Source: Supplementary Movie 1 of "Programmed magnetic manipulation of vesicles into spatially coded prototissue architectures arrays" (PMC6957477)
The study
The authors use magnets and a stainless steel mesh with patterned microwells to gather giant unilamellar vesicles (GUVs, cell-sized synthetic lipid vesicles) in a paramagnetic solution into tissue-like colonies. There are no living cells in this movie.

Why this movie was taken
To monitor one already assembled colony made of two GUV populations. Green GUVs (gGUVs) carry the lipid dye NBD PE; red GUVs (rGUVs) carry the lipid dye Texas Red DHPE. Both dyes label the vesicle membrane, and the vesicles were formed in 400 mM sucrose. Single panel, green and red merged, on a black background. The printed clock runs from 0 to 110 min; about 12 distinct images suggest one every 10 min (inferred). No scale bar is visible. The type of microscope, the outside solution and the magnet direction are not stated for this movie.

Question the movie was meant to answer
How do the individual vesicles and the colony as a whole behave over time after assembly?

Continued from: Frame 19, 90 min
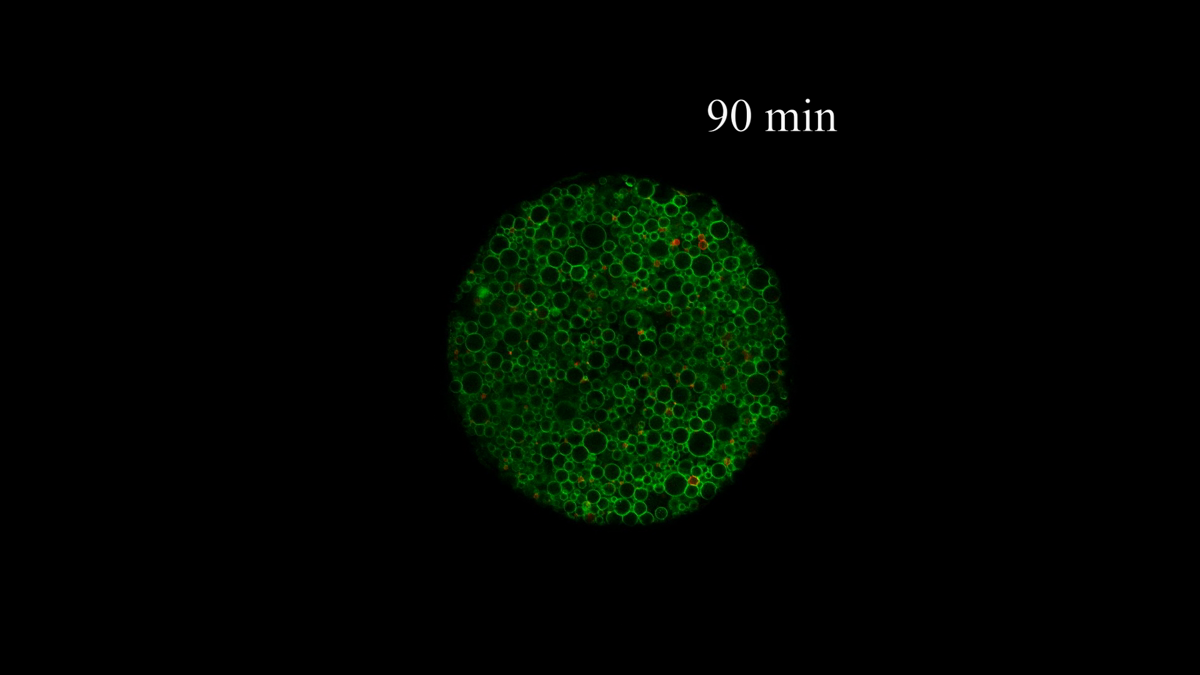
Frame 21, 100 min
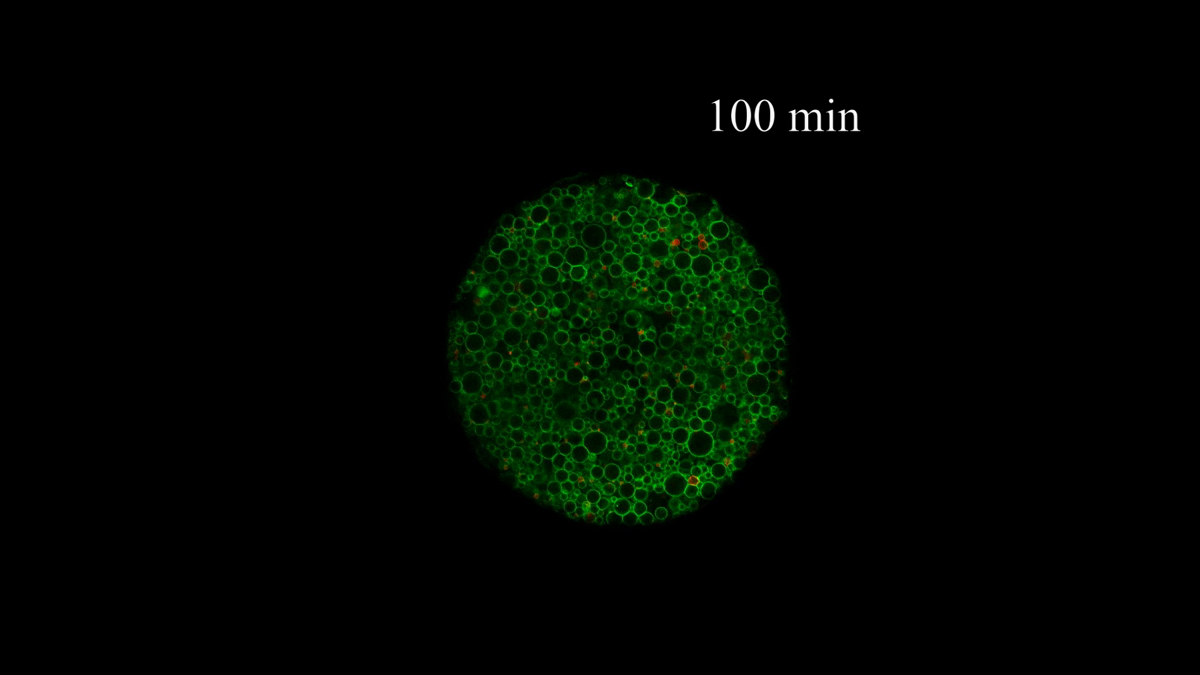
The colony still behaves as a fixed framework at one hundred minutes: the large gGUVs keep their places and diameters, and the central gaps and outer boundary persist. Inside a gGUV at the top of the gaps, the hazy membrane looks more speckled, while the extra membrane in the large gGUV below them is clearer and drawn out toward one wall. In the gGUV at the margin, a bright speck has returned to the side of the lumen.

Around the gaps the slower change continues. To their left, the outline of a gGUV that was only haze at the start is now clear, while the rings of a few gGUVs bordering the gaps have weakened. With some vesicles entering focus as others leave it, this is probably slow settling of poorly supported vesicles rather than a focus shift of the whole colony. NBD signal has also dimmed by about a fifth since the start, probably by bleaching, but that affects the colony as a whole.

Moving contents say little about adhesion between the hosts, so caging, adhesion and a residual magnetic force all remain possible. The touching rGUV pair and the polygonal rGUV remain distinct, with no visible fusion.

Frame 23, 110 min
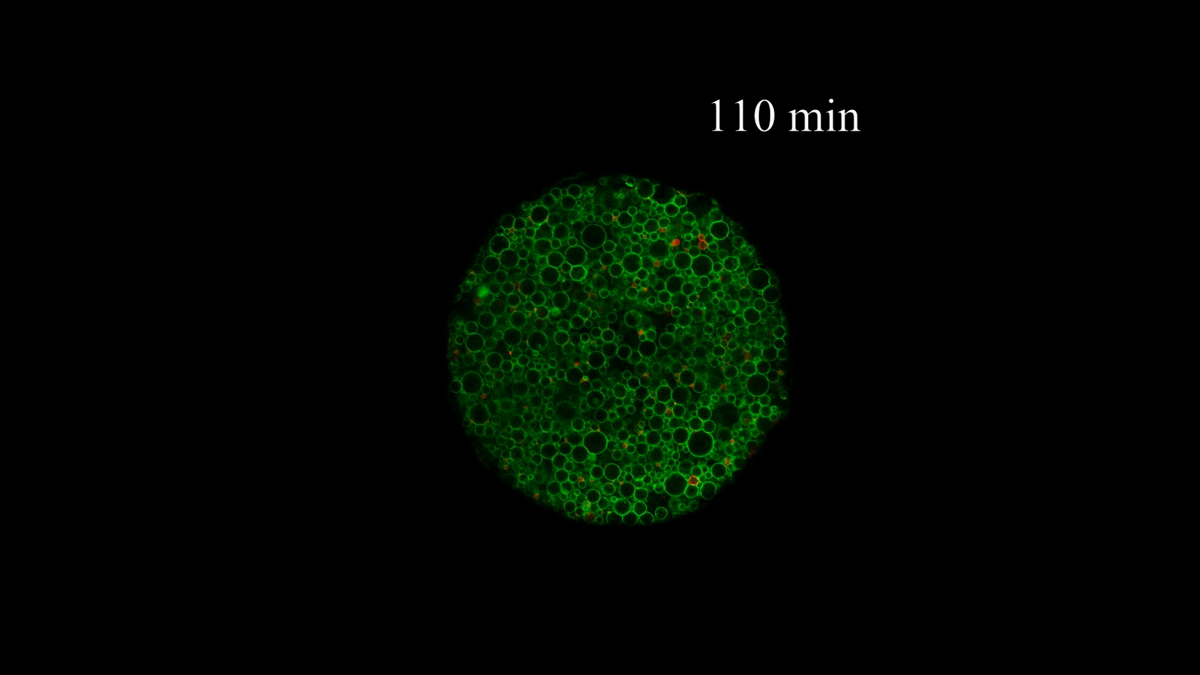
The colony ends the movie as an arrested packing. The largest gGUVs have moved by no more than about 2% of their diameter and changed diameter by no more than about 3%, the colony's area is unchanged within 1%, and the polygonal rGUV and touching rGUV pair remain distinct. Over 110 minutes, this plane shows no progressive spreading, clear compaction, rupture or fusion.

The exception is a slow creep beside the central gaps, where some smaller gGUVs have shifted by up to about 6% of their diameter without changing neighbours. They are probably settling where support is incomplete.

The extra membrane inside the gGUV below the gaps is now a compact round patch near the middle of the lumen, as if an enclosed vesicle had drifted back. In the larger gGUV between the gaps and the margin, by contrast, the enclosed ring has stayed to one side since about fifty minutes; weak contact with the wall, or chance, could explain that.

Caging, adhesion, gravity and residual magnetic force all remain possible causes of the arrest. Separating them would require removing the field, inverting the colony or gently disturbing it. In later work with similar GUV prototissues, three-component assemblies stayed stable on an inverted mesh for 120 minutes (PMC9021269).

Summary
This prototissue has no cytoskeleton, metabolism or adhesion proteins, so its form depends on membrane mechanics, osmosis, crowding and outside forces. At 0 min, NBD-labelled gGUVs of widely varying size already form a dense, nearly circular colony, with sparse, mostly small rGUVs singly or in small clusters. From 0 to 110 min the largest gGUVs move by no more than about 2% of their diameter and change diameter by no more than about 3%, and the boundary and central gaps persist. Neighbours probably cage each vesicle; adhesion, gravity or residual magnetic force may help. The framework does not coarsen like a foam, as expected when sugar and phospholipid pass very slowly between vesicles.

Two kinds of change stand out. Membranes enclosed in several gGUVs move from one image to the next throughout, by up to about 40% of the host's diameter, while their hosts stay still; bright specks in some lumens and in a dark pocket near the margin move too. Beside the central gaps, some gGUVs creep slowly by up to about 6% of their diameter, some rings fade and one gGUV outline comes into view, probably by local settling. An NBD-rich patch wedged between two large gGUVs is present from the start. NBD signal dims by about a fifth by 100 min, probably by bleaching.

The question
The movie answers the question partly. In this plane, individual vesicles keep their place, size and neighbours apart from the slow creep at the gaps, and the colony neither spreads nor clearly compacts; comparing 0, 60 and 110 min shows this best. The polygonal rGUV and the touching rGUV pair stay distinct in every frame, with no clear fusion, rupture or widespread lipid mixing.

The movie does not show why the colony is stable, because the magnet state is not given and nothing disturbs the packing. It cannot show behaviour at other depths, movement between ten-minute images, or retention of lumen contents, because both dyes label membrane.

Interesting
1. The polygonal rGUV and a faceted gGUV above the centre keep their corners beside rounder neighbours throughout. They may have lower tension and spare membrane area. The shapes are clear; the cause is moderately likely. Micropipette aspiration or a tension-sensitive dye could test this, and mild swelling should round them.

2. Membranes inside the gGUV below the gaps, a larger one between the gaps and the margin, and a smaller one near the margin change place while the outer rings stay fixed, like mobile compartments in still cells. They show that thermal motion still acts inside a colony whose vesicles are arrested. I am fairly sure of the motion and moderately sure of enclosure, since a vesicle above or below could look similar. Fast z-stacks would settle it.

3. NBD and Texas Red overlap at the polygonal rGUV's rim, so lipids might exchange locally without fusion. My confidence is low: closely apposed membranes would look the same, and Texas Red does not rise in its largest gGUV neighbour, though a small transfer would be missed. FRET between the dyes or super-resolution imaging, with a lumen dye to check for content mixing, would distinguish contact, lipid exchange and fusion.

